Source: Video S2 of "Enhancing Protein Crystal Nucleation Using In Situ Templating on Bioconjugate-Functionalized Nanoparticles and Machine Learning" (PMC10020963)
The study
The authors test whether 5 nm gold nanoparticles, bare or carrying chemical groups that bind particular amino acids (maleimide or NHS ester), affect protein crystallization. No cells are filmed. A microfluidic chip mixes protein and precipitant streams and makes near-identical aqueous droplets in fluorinated oil, each an independent trial.

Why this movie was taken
It is the control, with no nanoparticles. The caption does not name the protein; it is probably hen egg white lysozyme (final 20 mg/mL lysozyme, 60 mg/mL NaCl, acetate buffer, pH 4.5), but insulin was also tested. Droplets lie in a single layer in a sealed rectangular glass capillary, 200 µm thick and 2 mm wide. There is no dye: the capillary sits between two crossed polarizers, so protein crystals appear bright. Debris on the capillary can be an artifact. Single panel; the methods give one image per minute, but the movie's frame interval is not stated. No clock or scale bar is visible.

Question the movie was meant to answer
Without nanoparticles, do crystals appear in the droplets, and if so when, and how does the number of droplets containing them change over time?

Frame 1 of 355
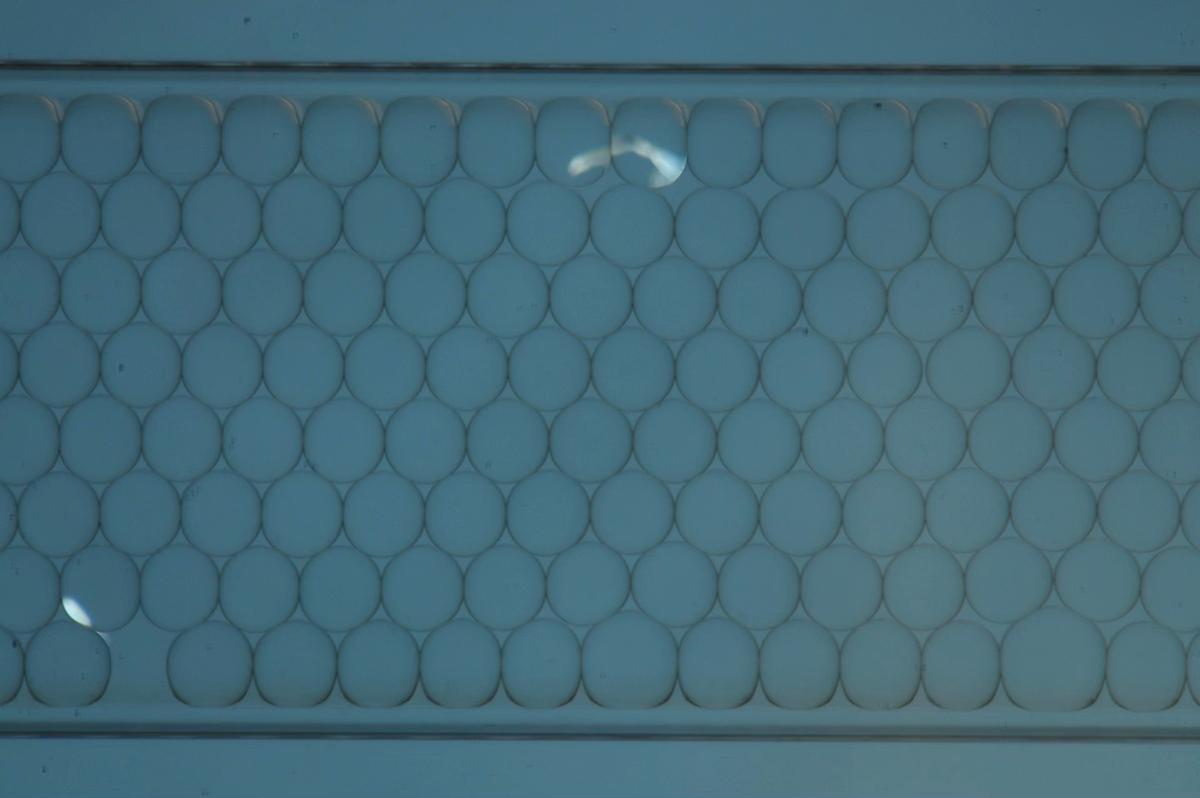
The protein in these droplets, probably hen egg white lysozyme, is dissolved but probably supersaturated, and no crystal is yet recognisable in any of them. At pH 4.5 lysozyme carries a strong net positive charge, so its molecules repel one another. Salt screens that charge and lowers solubility, which lets attractive contacts form. Even so, molecules must first gather by chance into an ordered nucleus large enough to keep growing, and this barrier can hold a supersaturated solution clear for a long time. Once past it, a crystal grows by drawing protein from the surrounding solution.

Fluorinated oil separates roughly 120 droplets, packed in eight rows, so a nucleus in one should not seed its neighbours, and each droplet reports its own waiting time. Without gold nanoparticles, this control probes nucleation in the protein solution itself, plus any help from the oil interface or stray impurities.

Dissolved protein has no ordered lattice to rotate polarized light, and the droplet interiors are uniformly dim. The two bright bodies are probably birefringent debris on the capillary: the larger spans two neighbouring droplets, and the smaller lies at a droplet's edge with a faint extension into the oil. Neither should be counted as a crystal-bearing droplet unless later growth shows otherwise.

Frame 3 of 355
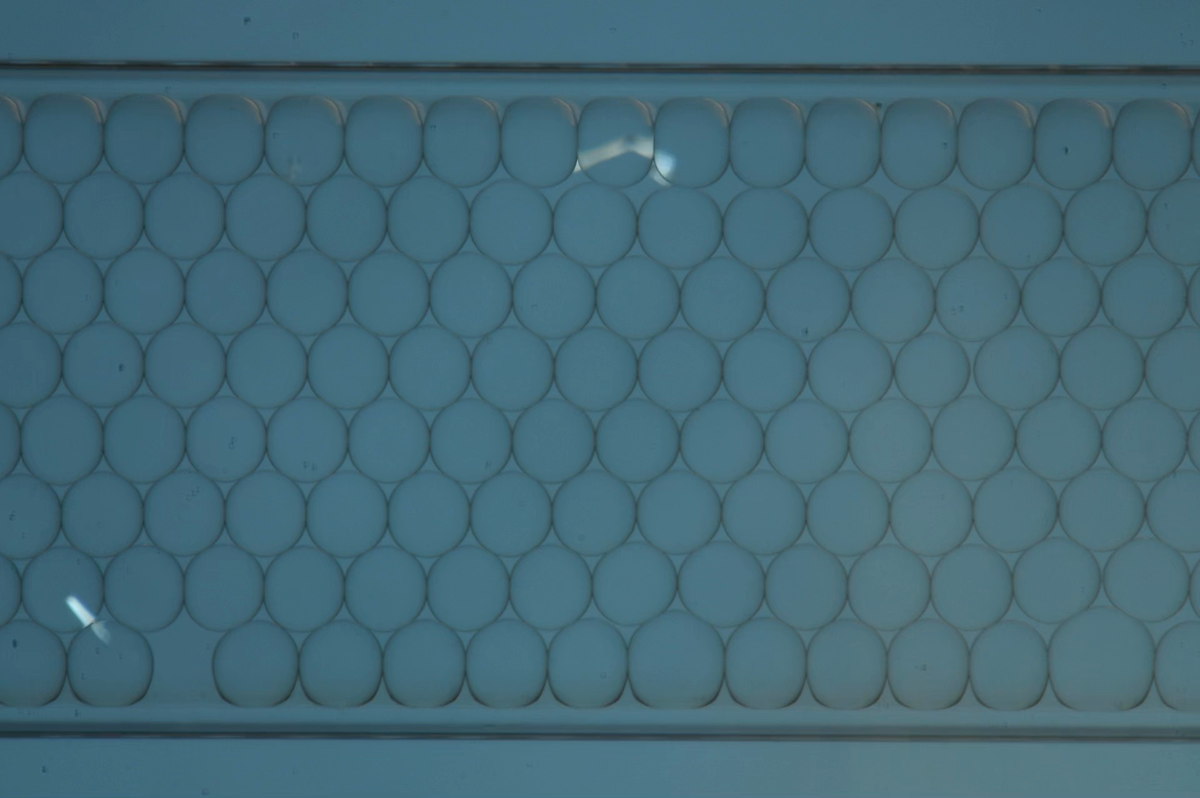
The protein remains dissolved as far as this movie can show: no droplet has gained a bright body that travels with it, so nucleation has not yet produced a crystal large enough to detect. Submicroscopic clusters or nuclei could already exist, but they would be too small to show between the polarizers.

The whole droplet array slides along the capillary by about half a droplet, probably carried by residual oil flow after loading. The two bright bodies stay in place as droplets pass, which strongly supports debris on the glass. Their outlines change probably because the curved droplet edges refract them differently. A faint mark near the wall-side row also keeps its position between the last two frames, so it is probably debris too.

The droplets slide without visibly merging, so the trials stay separate. Because some can leave the field while others enter, a real crystal should be followed with its own droplet.

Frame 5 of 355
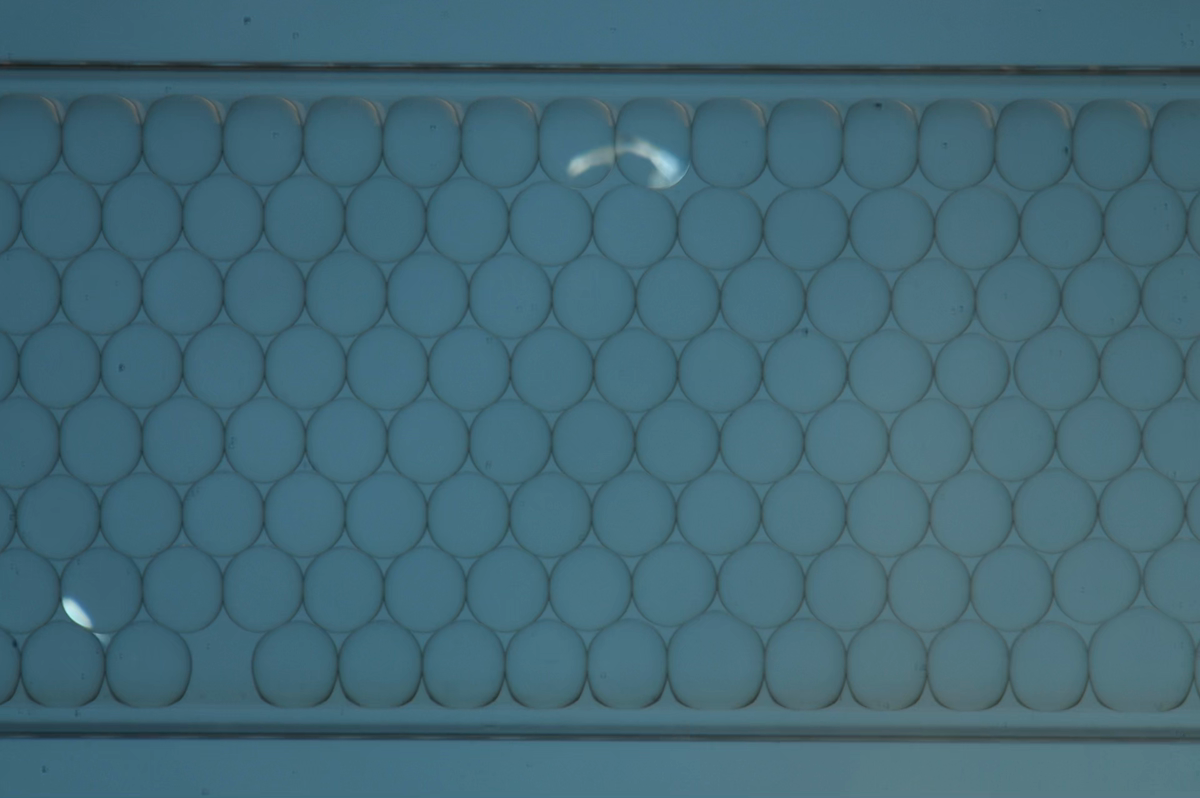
The protein is still dissolved as far as the polarizers can show. No droplet carries a new bright body along with it, so any nuclei remain too small to detect, and the count of crystal-bearing droplets stays at zero.

The array slides a further half droplet at a steady pace, keeping its neighbours and the vacant place in the wall-side row. The droplets thus move as a packed raft and remain separate trials. The larger bright body bends into an arch and the smaller one shortens while both stay in place. A protein crystal would not reshape like this so quickly and would travel with its droplet, so refraction of fixed debris by passing droplets still fits best.

The faint mark noted earlier is no longer recognisable, so calling it fixed debris is now less certain. A crystal should not dissolve in supersaturated solution, although one that turned could darken between the polarizers; changed refraction is probably the simpler explanation.

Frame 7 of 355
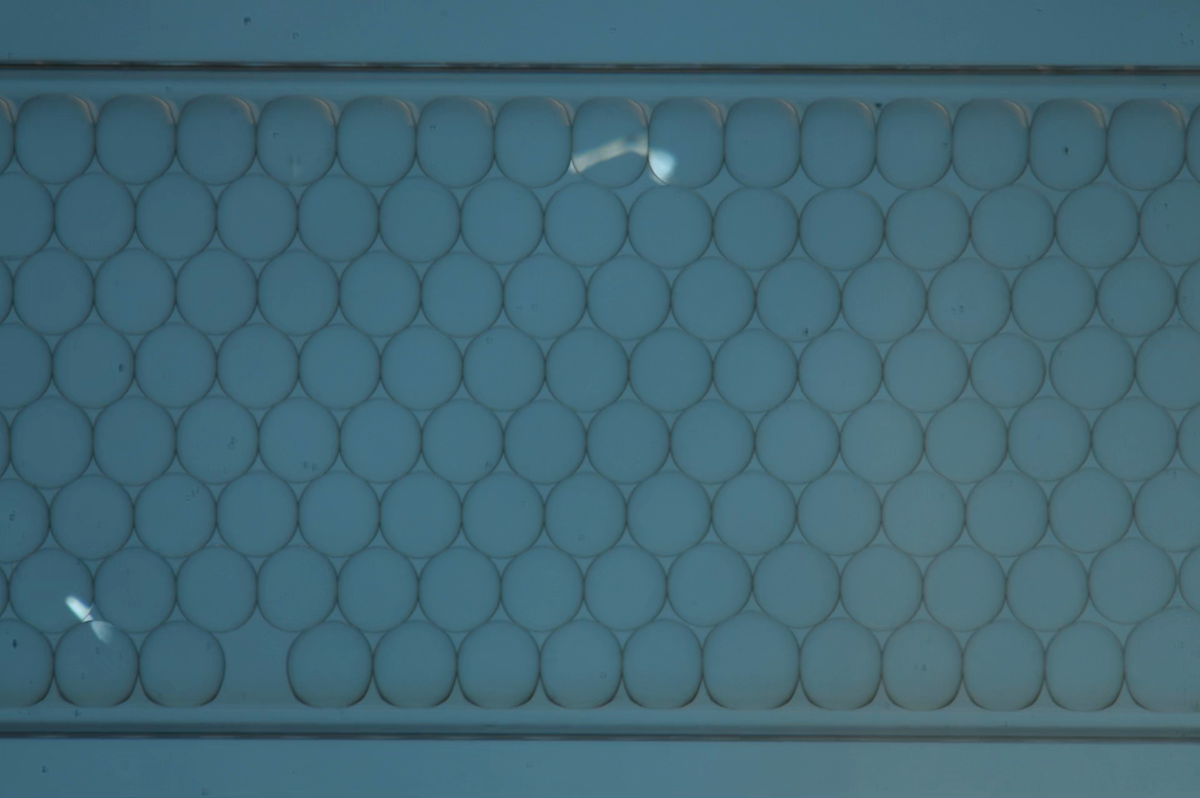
The protein still shows no detectable crystal. No droplet carries a bright body along with it, so the count stays at zero, which fits a solution still waiting for nucleation or holding nuclei too small to see. This early in the movie, an empty count says little about how high the barrier is.

The droplets advance by slightly less than half a droplet, keeping their neighbours and the vacancy in the wall-side row, so the trials remain separate. The smaller bright body shrinks to a sliver in the oil gap between droplets, then reappears as two pieces on either side of a droplet boundary, all without leaving its place. Growth cannot explain such a reversal, but droplet edges refracting fixed debris can. Several dark specks also stay put as droplets pass, so they probably lie on the glass.

A faint streak is now visible in the wall-side row opposite the vacancy. If it is the mark noted earlier, its return favours fixed debris.

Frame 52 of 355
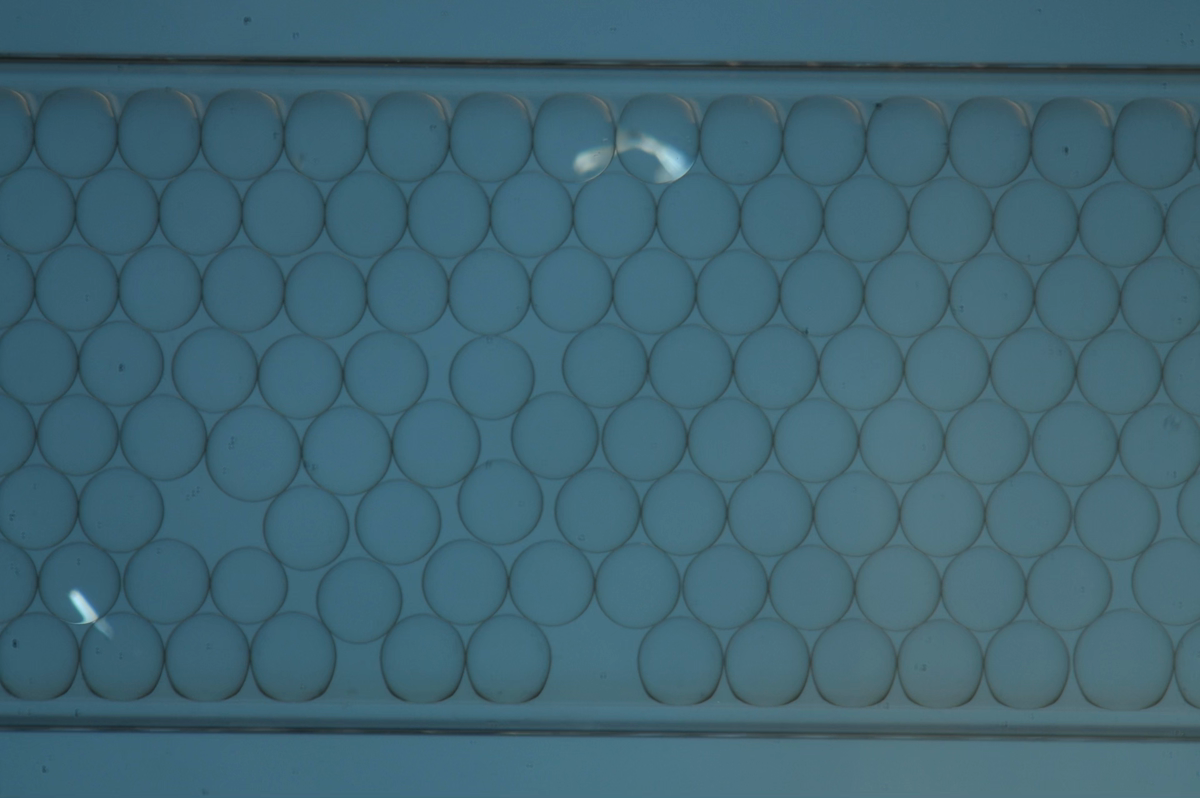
The protein is still in solution as far as the polarizers can show: no droplet gains a bright body that moves with it, so the count stays at zero. If frames are one minute apart, which is not certain, this is about 45 minutes without a detectable crystal. That fits slow nucleation, but nuclei too small to see cannot be excluded.

The droplets advance by about four diameters and slow markedly, probably as residual oil flow dies down. Gaps enter with the upstream droplets, and the packing around them loosens. An unusually large droplet and a small one enter too; the large one may be a fusion that happened out of view, but no merging is seen here. Since nucleation chance scales with volume, such droplets are not quite equal trials.

The two bright bodies still dim and recover in place, and the faint streak recurs at one spot as droplets pass, so it too is probably fixed debris.

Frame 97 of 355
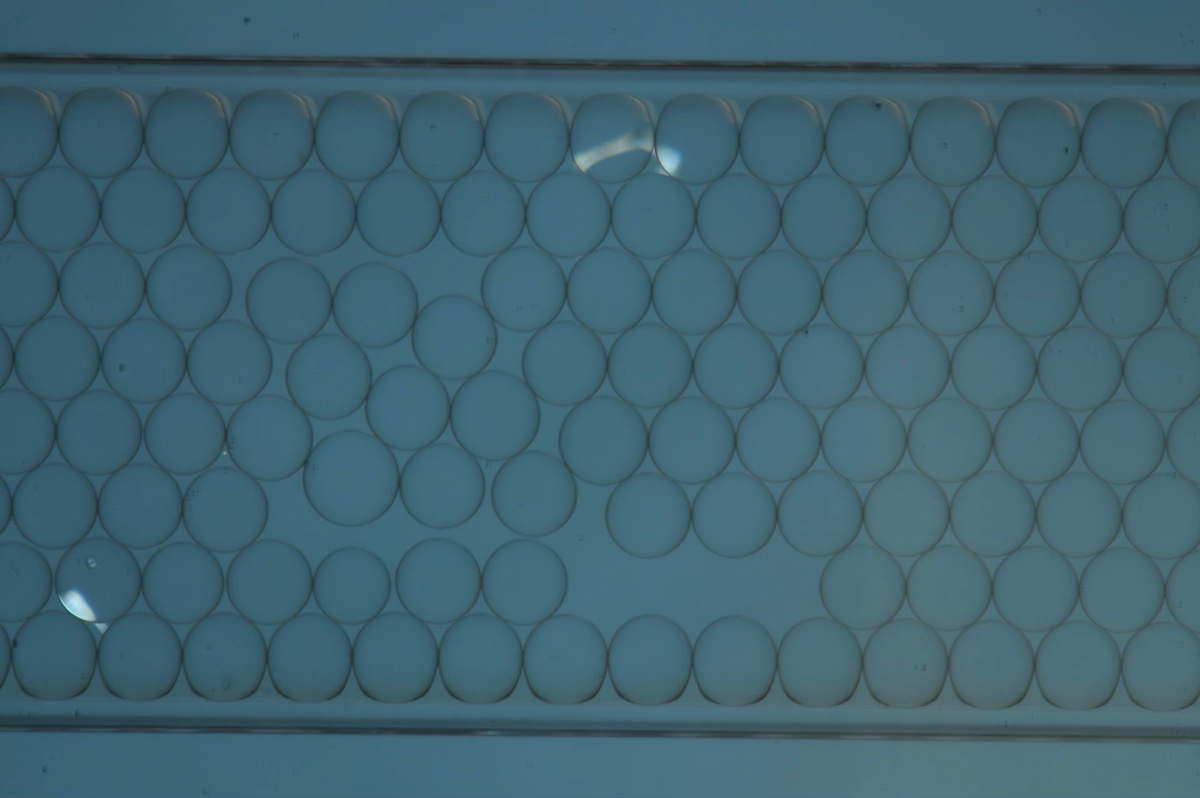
Nucleation has probably produced the first detectable crystals, in two droplets, so the tentative count rises from zero to two. In the droplet passing the smaller fixed bright body, a faint mark emerges at about frames 82 to 86, brightens from about frame 88 and becomes a compact body. In the wall-side row, just downstream, a faint dark body gathers low in another droplet from about frame 88. Both stay with their droplets while specks on the glass beside them do not, as crystals should and debris should not. The second could look dark because of its orientation between the polarizers or because it is still too thin to rotate much light.

If frames are one minute apart, the wait was nearly an hour and a half, which fits a high nucleation barrier without gold. Each nucleus must have formed earlier, because it is far too small to see.

A tiny bright speck at the rim of one droplet, near the loosened region, lies over fixed specks on the glass, so it is probably debris refracted by that rim.

The droplets advance about one and a half diameters and rearrange abruptly near frame 87, when one drops into the wall-side vacancy and opens a larger gap in the next row. The large and small droplets persist and no merging is visible, so the trials stay separate.

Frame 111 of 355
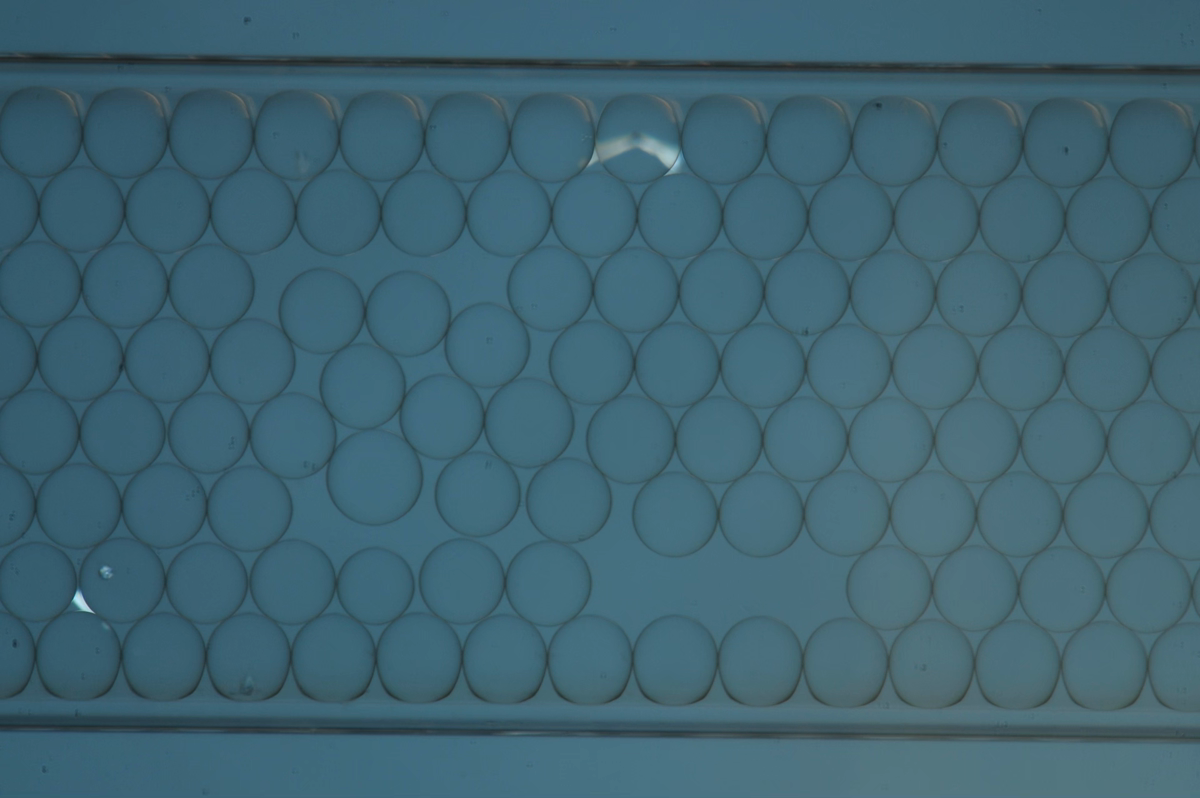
The two crystallised droplets keep drawing protein into ordered lattices, and no other droplet shows a convincing crystal, so the tentative count stays at two. The compact body beside the smaller fixed debris grows from about 20 to about 36 µm wide, judged against the 2 mm capillary, and drifts downstream with its droplet, while the debris dims and recovers in place. The wall-side body darkens, broadens and shows its first bright edge by the end, so it is becoming recognisable as birefringent.

The compact body also shifts somewhat within its droplet, as a crystal suspended in liquid could. Its irregular outline could mean one intergrown crystal or several from separate nuclei.

The tiny rim speck fades near its original spot as droplets pass, favouring debris. Two positives among so many similar trials fit rare, chance nucleation without gold. The array advances only about a third of a diameter, so droplets are easy to follow.

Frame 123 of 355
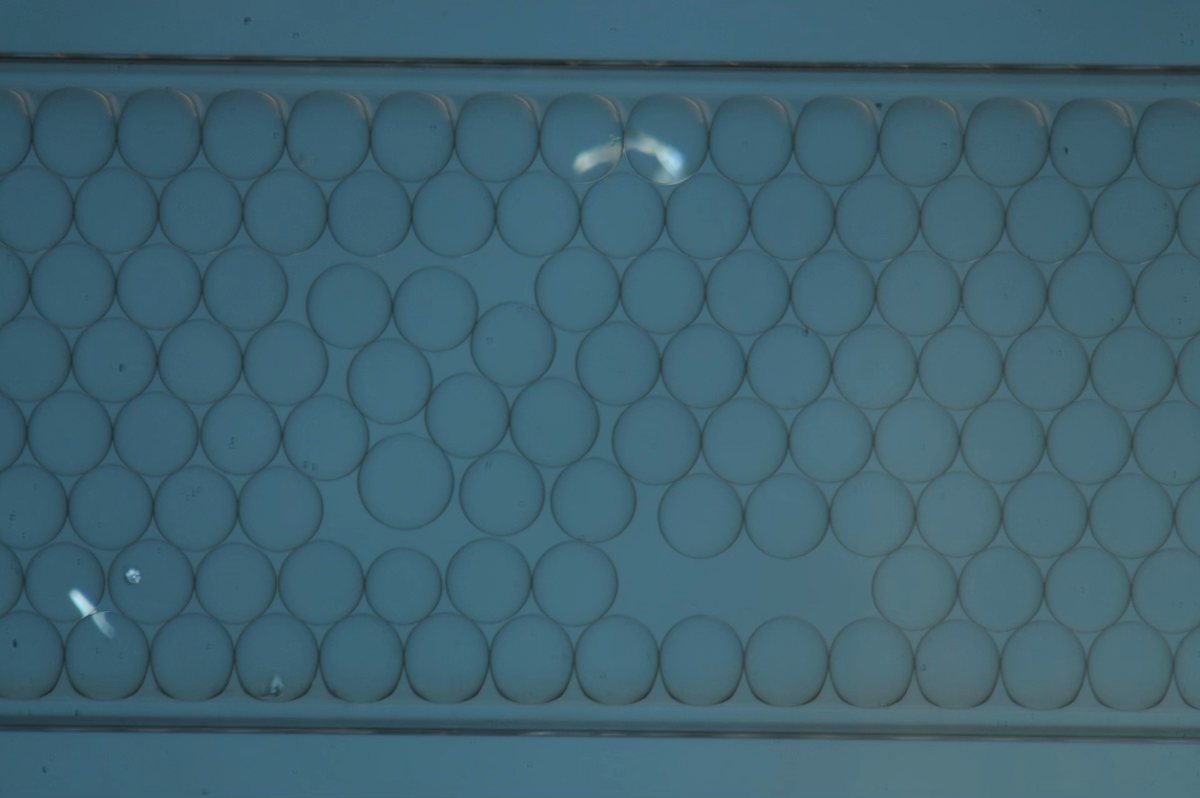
The wall-side crystal now becomes clearly birefringent: its droplet-bound dark body brightens steadily into a small angular one and keeps its place near the rim as the array advances by about a third of a diameter. That fits protein adding to an ordered lattice, though a turning crystal could also brighten. No further droplet shows a convincing crystal, so the tentative count stays at two.

The first cluster travels with its droplet throughout, strengthening its identification as crystal. It brightens but widens by less than a tenth, so its growth over this interval is slow or partly hidden by rotation.

These two droplets do not touch, and their immediate neighbours stay clear, which fits separate nucleation events. The second crystal's position near the rim could reflect interface-assisted nucleation, or simply drifting there later. The faint streak at the opposite wall stays put as droplets pass, so it remains debris.

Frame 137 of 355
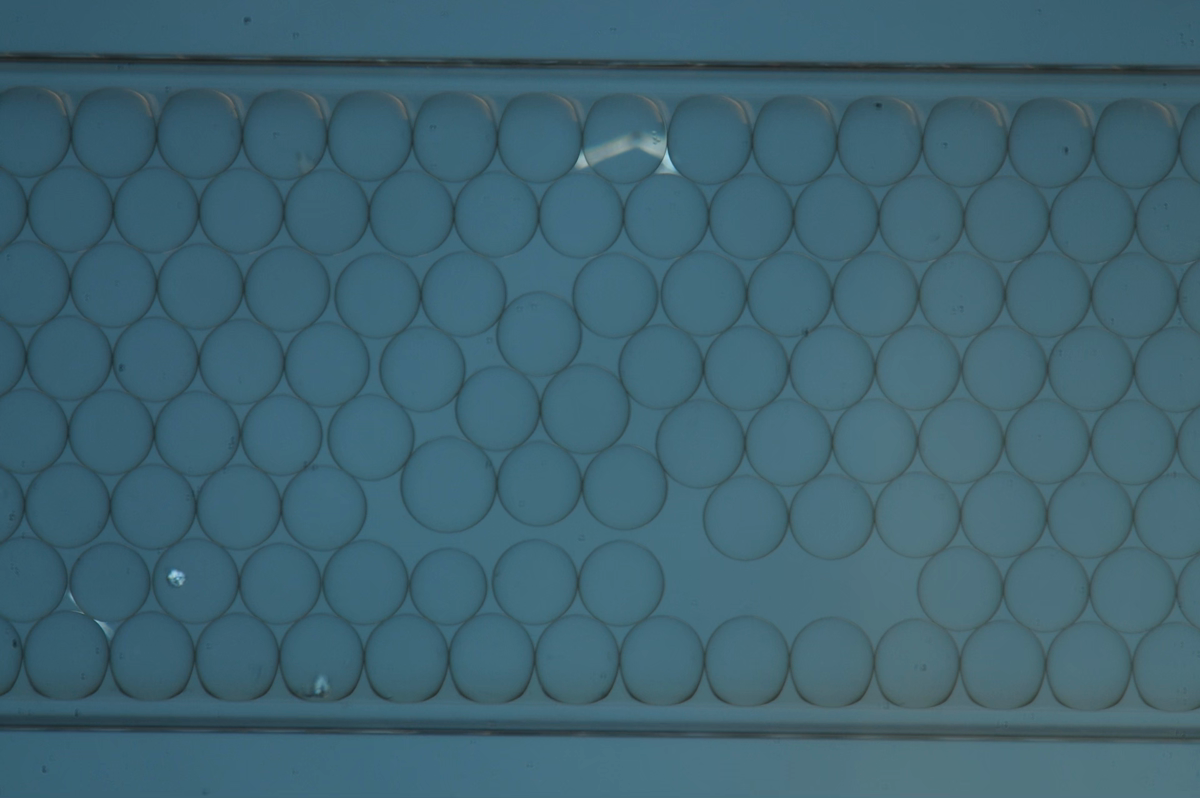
Nucleation has probably produced two more detectable crystals, so the tentative count rises to at least four. From about frame 128 a faint dark body emerges in the wall-side droplet just upstream of the wall-side crystal, and another in a droplet far downstream, in the second row from the opposite wall. Both stay with their droplets and darken. Faint marks in one or two others remain unresolved. Nucleation is still the rare step, since about a hundred similar droplets stay clear.

One of the new positives touches both earlier ones, but the other lies far from them, so this adjacency could be chance and does not show seeding across the oil.

The wall-side crystal brightens and broadens while riding with its droplet as the array advances by about half a diameter. The first cluster also widens by about a quarter, to roughly 50 µm, so protein is still joining it. Because a lysozyme crystal packs protein tens of times more densely than this solution, a solid cluster of that size could already hold roughly a quarter of its droplet's protein. Such depletion should make a second nucleation there less likely.

The smaller fixed body swells, then nearly vanishes as droplet edges cross it, confirming debris. Droplets in the loosened region close up without merging.

